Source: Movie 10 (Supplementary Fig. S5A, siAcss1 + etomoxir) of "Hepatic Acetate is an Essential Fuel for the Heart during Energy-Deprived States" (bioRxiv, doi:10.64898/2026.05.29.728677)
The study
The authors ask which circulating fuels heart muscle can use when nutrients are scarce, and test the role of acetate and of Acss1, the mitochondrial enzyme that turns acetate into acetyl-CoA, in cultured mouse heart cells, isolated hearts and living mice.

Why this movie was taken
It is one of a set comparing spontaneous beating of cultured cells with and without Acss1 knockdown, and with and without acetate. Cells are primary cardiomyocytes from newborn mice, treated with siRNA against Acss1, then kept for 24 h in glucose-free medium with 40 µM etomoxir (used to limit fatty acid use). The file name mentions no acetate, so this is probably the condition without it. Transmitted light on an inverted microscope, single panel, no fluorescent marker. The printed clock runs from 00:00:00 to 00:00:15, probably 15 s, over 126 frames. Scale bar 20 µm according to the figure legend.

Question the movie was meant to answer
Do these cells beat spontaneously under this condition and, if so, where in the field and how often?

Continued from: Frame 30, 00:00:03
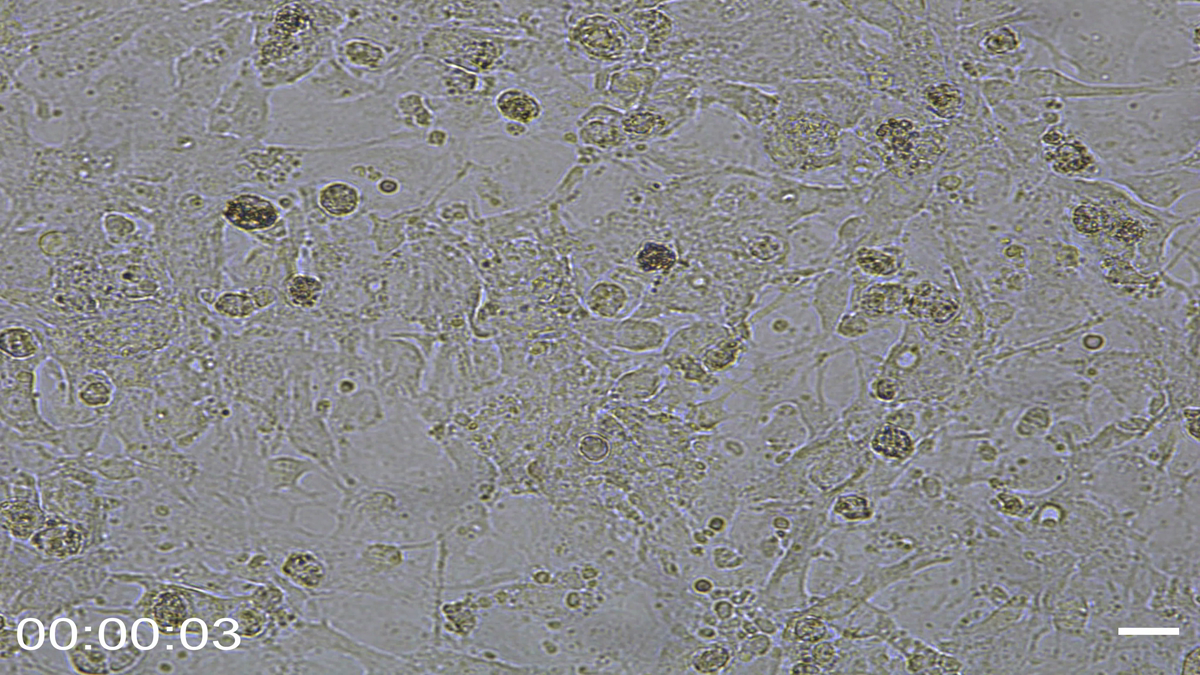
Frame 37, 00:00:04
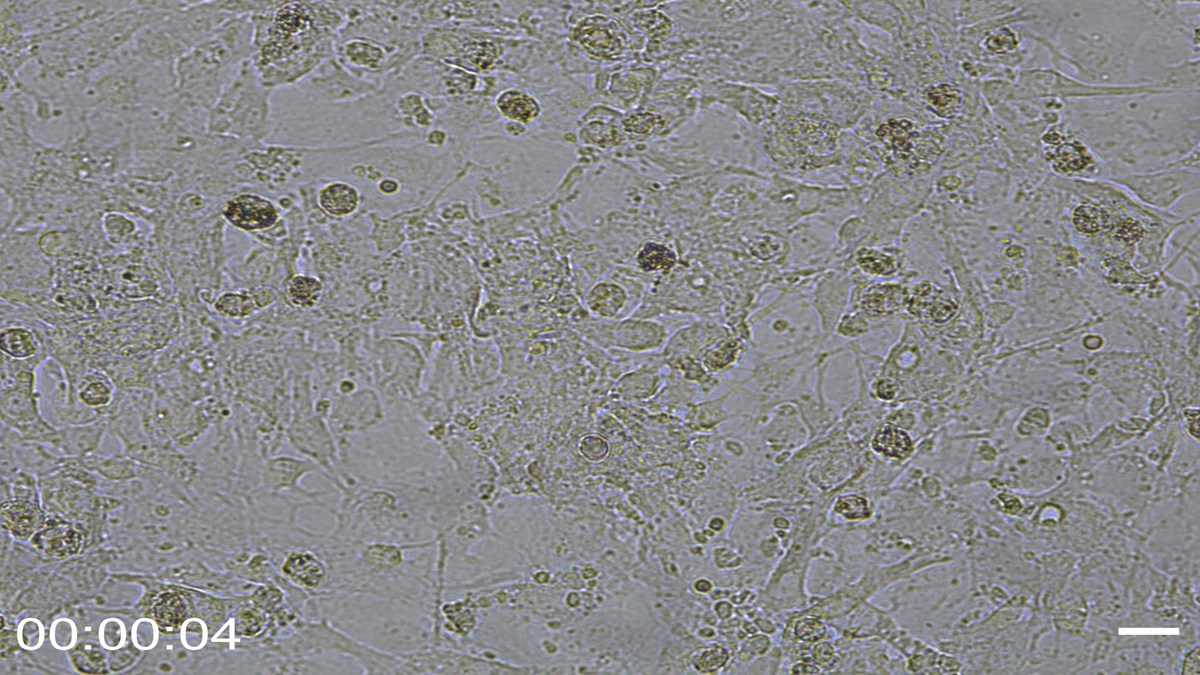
The heart cells stay at rest for roughly another 0.8 s, more than a second since the travelling contraction ended. The coarsely granular cells, the spindle-shaped cell beside the smooth, thin area and the fine strand between the rounded cells all hold their length and position, so no twitch of ordinary duration fits into this stretch. Regular beating at about once a second or faster is now unlikely in this field.

If the myocytes are short of ATP, one possible route to silence without contracture is electrical. In other heart cells, a falling ATP-to-ADP ratio opens ATP-sensitive potassium channels, which hold the membrane near its resting voltage and can suppress firing (PMC9274113), sparing the ATP that contraction and calcium pumping would use. Local calcium release could still shorten one cell under such a brake. That is only a guess here, since the movie reports neither voltage nor ATP.

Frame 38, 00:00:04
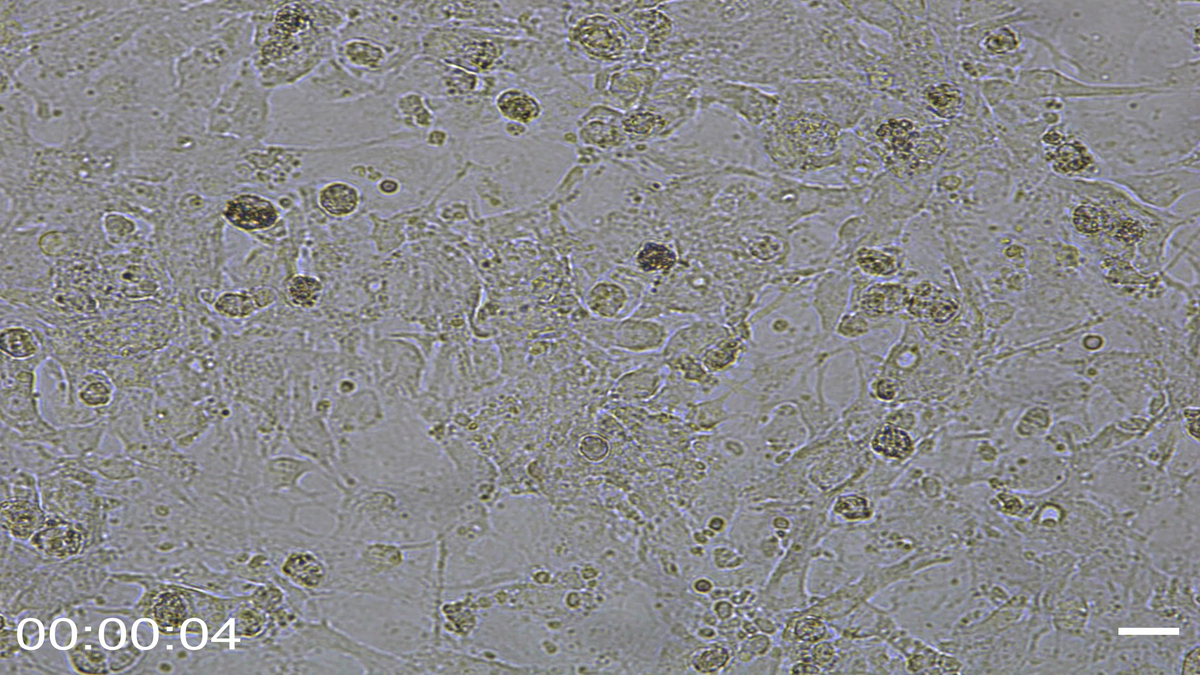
The heart cells stay at rest within the same clock second. In the broad, thin sheet between the clusters of rounded cells, the long slender processes keep their length and the rounded cells keep their spacing, so no myocyte there is shortening or pulling on its neighbours. This does not change the reading: rare, weak activity in single cells and no shared beat, with the cause unresolved.

The rounded cells also hold their lumpy, beaded outlines. That texture would fit dying cells that have blebbed or begun to fragment. In other cells, blebs are pushed out by pressure from actomyosin contraction and pulled back over seconds to minutes, so an interval this short cannot show whether blebbing continues. If these were once myocytes, their loss would leave fewer pacemaking cells and fewer gap-junction contacts, which could stop the layer from beating together even where survivors still make ATP.

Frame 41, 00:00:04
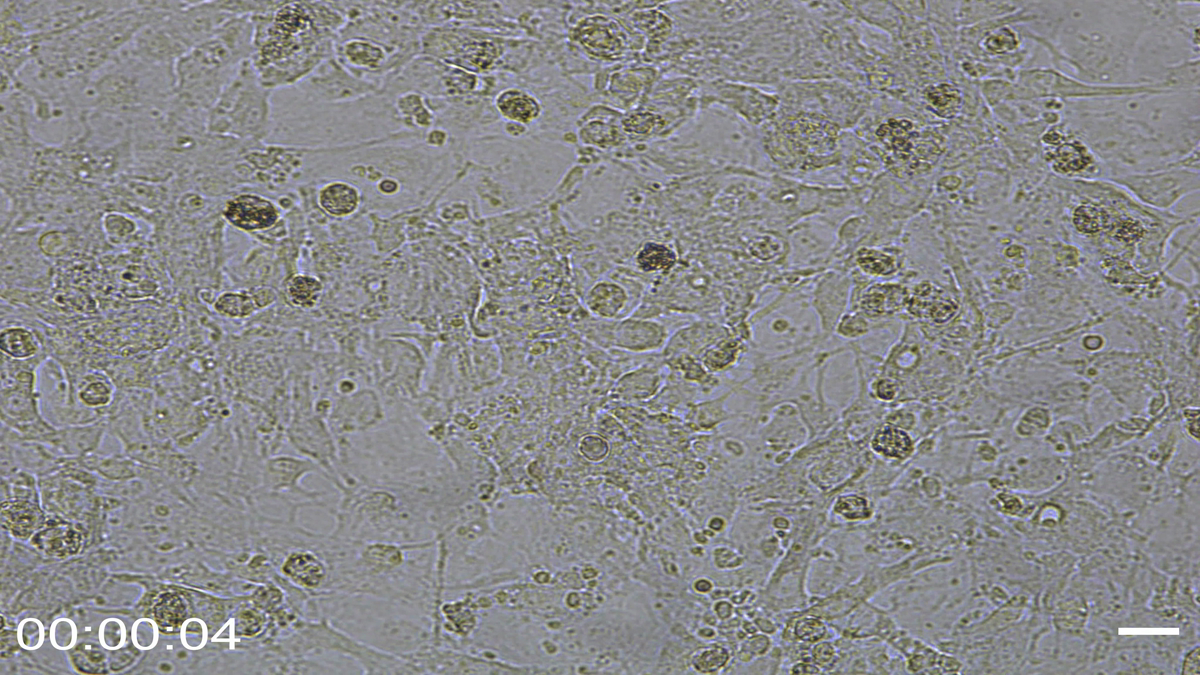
Two neighbouring granular cells are probably drawn toward each other very slightly at the end of this interval, by about 0.1 µm, while the rest of the heart cells stay at rest. In the thin sheet beside the paired, beaded rounded cells, the long straight process keeps its length and angle, and the curved cell borders around it are not drawn in and released.

The movement is close to the smallest that can be detected, so it adds little by itself, but its inward direction fits a weak local contraction more than loose debris. No shared beat accompanies it. A straight process like the one nearby probably carries steady tension from its own actin and myosin, as fibroblasts also do. Its stillness shows only that no strong, brief pull is reaching it, so the weak force made in a few cells is not transmitted across the sheet.

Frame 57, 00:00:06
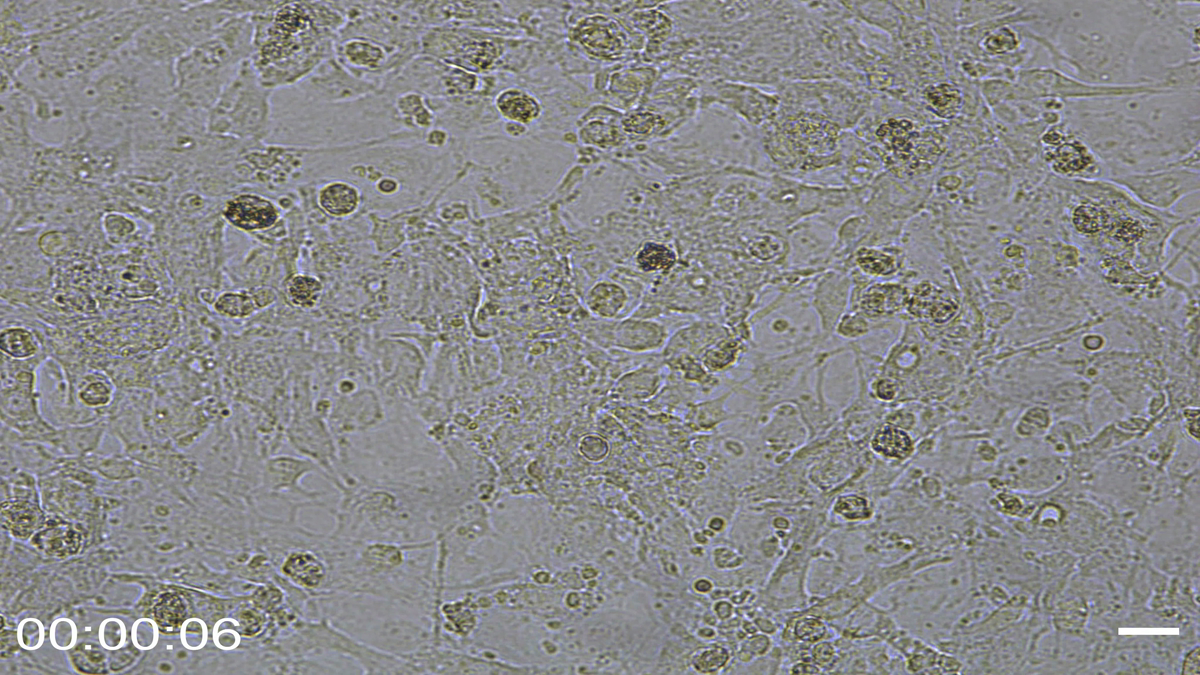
Several single heart cells twitch weakly at different moments during these two seconds, but the layer never beats together. The central cluster shortens again, nearly five and a half seconds after its first movement and with the same inward pattern, and relaxes within about one frame. A few tenths of a second later, two other groups on the far side of the layer each draw inward for about 0.2 s, first one and then the other. The movements are only about 0.1 µm, and neither the cells around the smooth, thin area nor the rounded cells are rocked.

The repeat in the same place argues for a living myocyte there, not chance. The scattered timing suggests that each cell acts on its own, as expected if gap-junction spread fails or if local calcium release, not a pacemaker, starts each event.

If low ATP limits them, fuel entry may not be the only cause. In other cells, etomoxir at 200 µM, five times the dose here, inhibits respiratory complex I (PMC5892939), so some effect beyond CPT1 at 40 µM cannot be ruled out.

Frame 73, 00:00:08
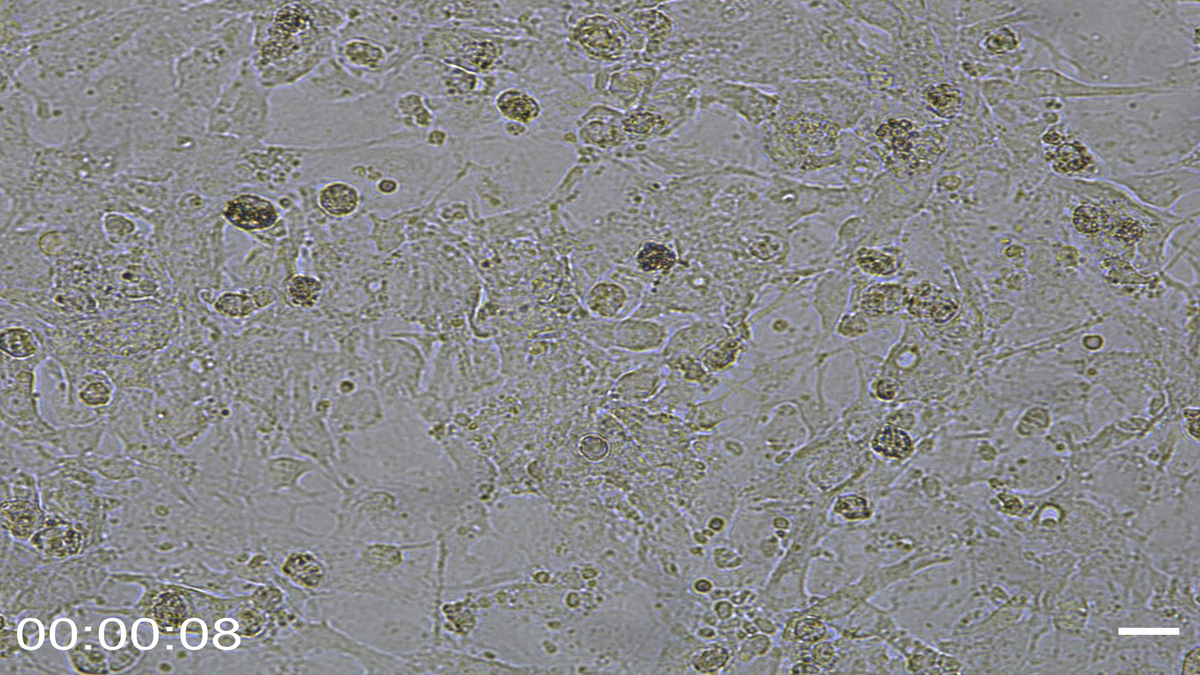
The heart cells stay at rest for almost two seconds, with none of the weak local twitches seen shortly before. Beside the paired, beaded rounded cells, the long straight process and the curved cell edge keep their length and position, and the rounded cells are not rocked. Shared beating at one beat every two or three seconds is now unlikely.

No shortened zone creeps through any granular cell in this stretch either. In other myocytes, when calcium overloads the sarcoplasmic reticulum, for example as pumps fail, spontaneous calcium waves can shorten a cell piece by piece without a full beat. The travelling contraction at the edge of the field earlier fits that idea, but a severe overload would be expected to set off waves more often than this. Seconds of rest between isolated events suggest that the stores refill slowly or only occasionally reach the release threshold; that is a guess, since calcium is not reported.

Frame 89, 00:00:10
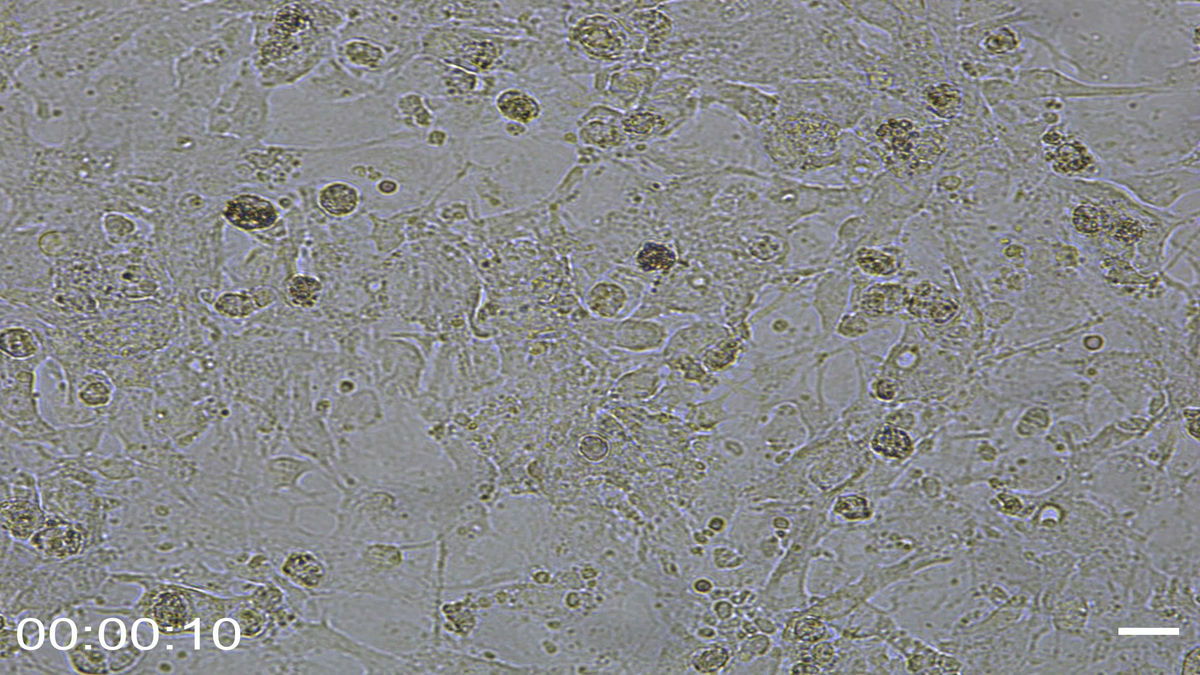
The heart cells stay at rest for nearly two more seconds, so about four seconds have passed since the last clear local twitch. The broad, granular cell next to the rounded cells neither shortens nor ripples in this stretch, and the small spread cell beside the smooth, thin area keeps its processes at the same length. No beat shared by the layer has appeared in about ten seconds, so any such rhythm would have to be slower than about six per minute.

The cells that twitched earlier also relaxed, so at least a few myocytes keep calcium stores, myofibrils and enough ATP for a weak contraction. For the others, rest and permanent loss look the same. Restoring glucose would help separate them: myocytes that resumed beating must have kept their membranes and contractile machinery. Electrical pacing would ask a different question, whether resting cells can still contract when their own pacemaking has failed.

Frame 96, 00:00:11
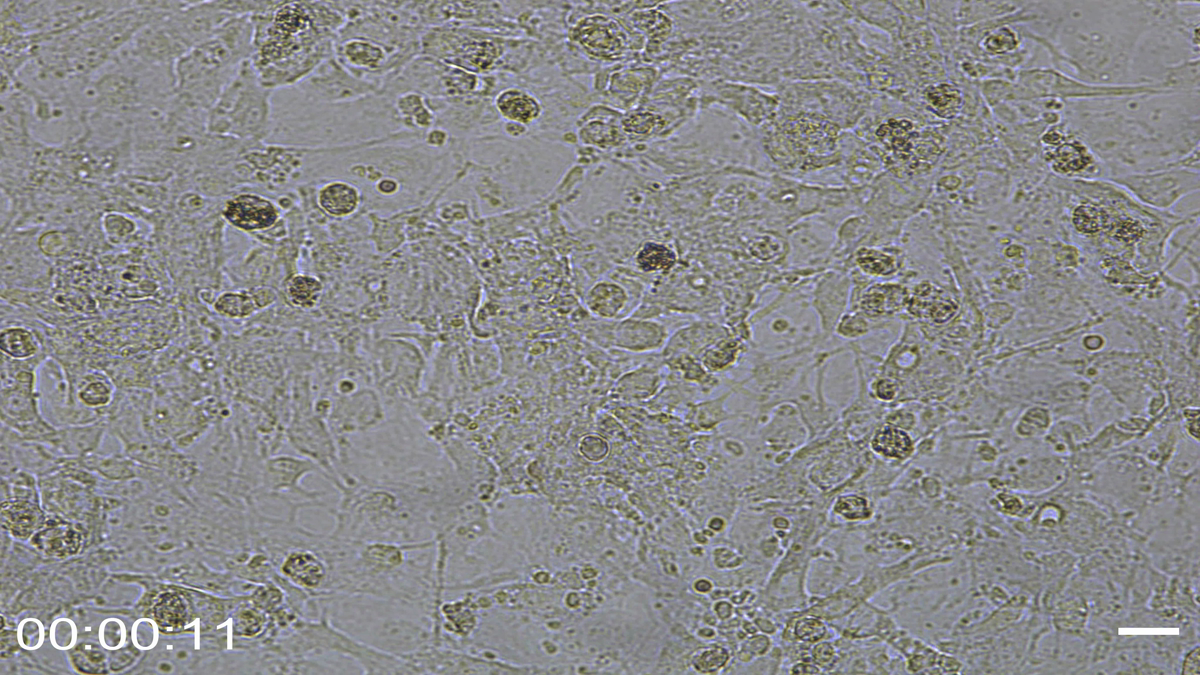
A group of granular heart cells at the border of the smooth, thin area begins to contract locally at the end of this interval. A strip about 20 µm long beside the fine processes draws inward by up to about 0.2 µm, and over these frames it grows from a small spot. Through the preceding half second or so the cells were essentially still, and the rest of the layer remains so.

A contraction that starts at one spot and enlarges within about 0.1 s fits calcium release beginning at one site and spreading along the cell, as in the edge cell earlier, although a weak electrical twitch is possible. It argues against these myocytes having lost their calcium stores or being locked in rigor. It also argues against complete pump failure in this group, because a sarcoplasmic reticulum that could not reload would have little calcium to release. The stillness of the neighbours shows that activity is not being passed on.

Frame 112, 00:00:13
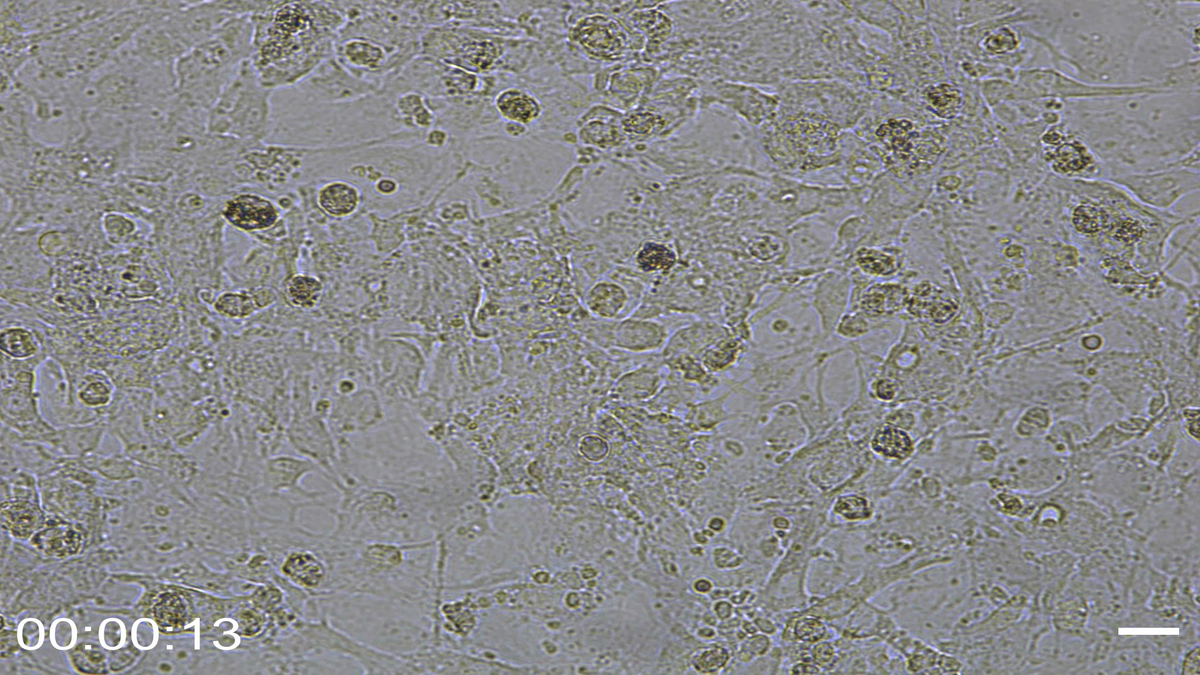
The granular heart cells at the border of the smooth, thin area contract a second time, giving the strongest movement of the recording. Their first, narrow contraction ends early in this interval; then, about half a second after it began, a region roughly 45 µm wide draws toward one point by up to about 0.3 µm, pulling slightly on the adjoining thin cell, and relaxes within about 0.3 s. Well under a second later another granular group, beside a beaded, dark cell, draws inward briefly; it had moved faintly once before. The rest of the layer stays still.

The second contraction covers the region almost at once, so it may be a true twitch, perhaps an action potential set off by the first calcium release; a local release that spread further would look similar. Either way, these are living myocytes that shorten and relax, but they recruit only their nearest neighbours. If acetate was indeed not added, Acss1 would have had little substrate apart from what the cells or any serum supply.

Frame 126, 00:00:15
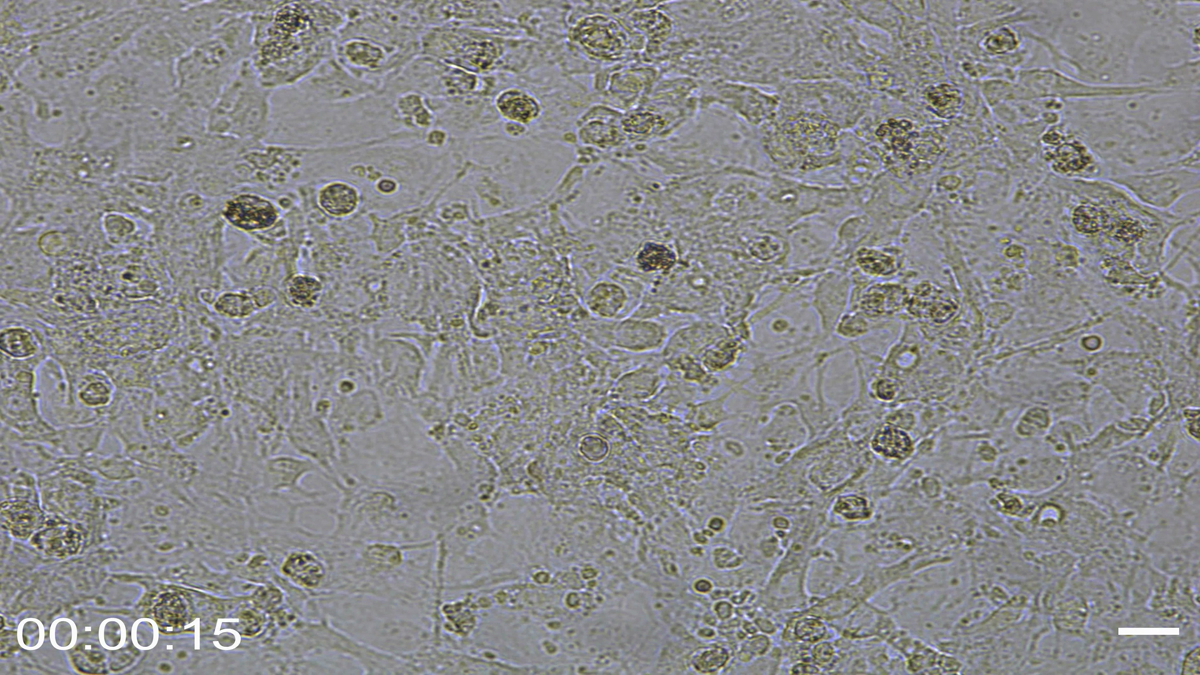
The heart cells rest for the last second and a half, so the answer for this field is that the layer never beats together in about 15 s; only single cells or small groups contract weakly now and then. The slender processes converging on the smooth, thin area, its beaded granular border and the long straight strand below keep their length at the end, and no rounded cell is rocked. The local contractions earlier were brief, at most about 0.3 µm, at several separate sites, and without a regular rhythm.

This fits living myocytes whose remaining fuels no longer support a coordinated beat, but does not prove it; lost pacemaking and poor coupling would look similar. It also sets a floor: if cells with intact Acss1 are equally quiet without acetate, knockdown can hardly lower beating further. The informative test would then be adding acetate. If it restarted beating in control cells but not in knockdown cells, that would point to acetate working through Acss1 and mitochondrial acetyl-CoA.

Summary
Newborn mouse heart cells can beat without nerves: spontaneous depolarization admits calcium, the sarcoplasmic reticulum releases more, myosin pulls on actin, and SERCA returns the calcium. Contraction and ion pumping need ATP, made largely by mitochondria from acetyl-CoA. Here glucose is absent, etomoxir limits long-chain fatty acid entry, and Acss1 knockdown should limit acetate use, although acetate was probably not added.

From 00:00:00 to 00:00:15 the layer never beat together, but it was not entirely still. Single granular cells or small groups shortened weakly, by about 0.1-0.3 µm, and relaxed within a few tenths of a second. In one edge cell, at 00:00:02, the shortened zone travelled at about 50-80 µm/s, as a calcium wave would (PMC13754233). The strongest contraction, at the border of the smooth, thin area around 00:00:12, followed a smaller one in the same place by about half a second. These movements show that some living myocytes keep calcium stores, myofilaments and enough ATP to contract weakly and relax. They recruited at most their nearest neighbours. Fuel shortage, lost pacemaking or poor coupling could each explain why no beat spreads.

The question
No coordinated spontaneous beat occurred: the count is zero in about 15 s. Weak local contractions were clear at about four sites: the central cluster (at the start and near 00:00:05), the granular edge cell (00:00:02), the border of the thin area (twice, near 00:00:11-12) and a group beside a beaded, dark cell (faint at 00:00:06, clearer at 00:00:12). A few fainter ones are less certain. None kept a regular rhythm.

In companion movies of the set, measured the same way, knockdown cells in glucose and control cells given etomoxir plus acetate moved over about nine tenths of the field. Control cells in etomoxir alone and knockdown cells given etomoxir plus acetate were nearly still, with rare local events, like this field. That pattern supports acetate sustaining beating through Acss1, and shows that knockdown alone did not stop beating when glucose was present. Each is one field, so cell density and variation between dishes could contribute.

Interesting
1. The travelling contraction could be a calcium wave from an overfilled or leaky sarcoplasmic reticulum, for example if low ATP slows the pumps; I am moderately sure of the wave and unsure of its cause. Calcium and voltage imaging together would show whether events start without an action potential, and caffeine release would measure the store.

2. Many rounded, dark cells with beaded outlines sit on the layer. They may be dying, so cell loss could contribute to the missing beat; I am moderately sure. Propidium iodide and active caspase-3 staining with a myocyte marker, compared across all conditions, would test this.

3. Smooth, flat cells lie between the granular groups that twitched. They could be fibroblasts separating small myocyte groups and limiting electrical spread; this is plausible but uncertain. Troponin T, vimentin and connexin 43 staining of the same field would show cell identity and contacts. Pacing, followed by refeeding with glucose, would show whether the myocytes can still be driven together and whether the loss of beating is reversible.

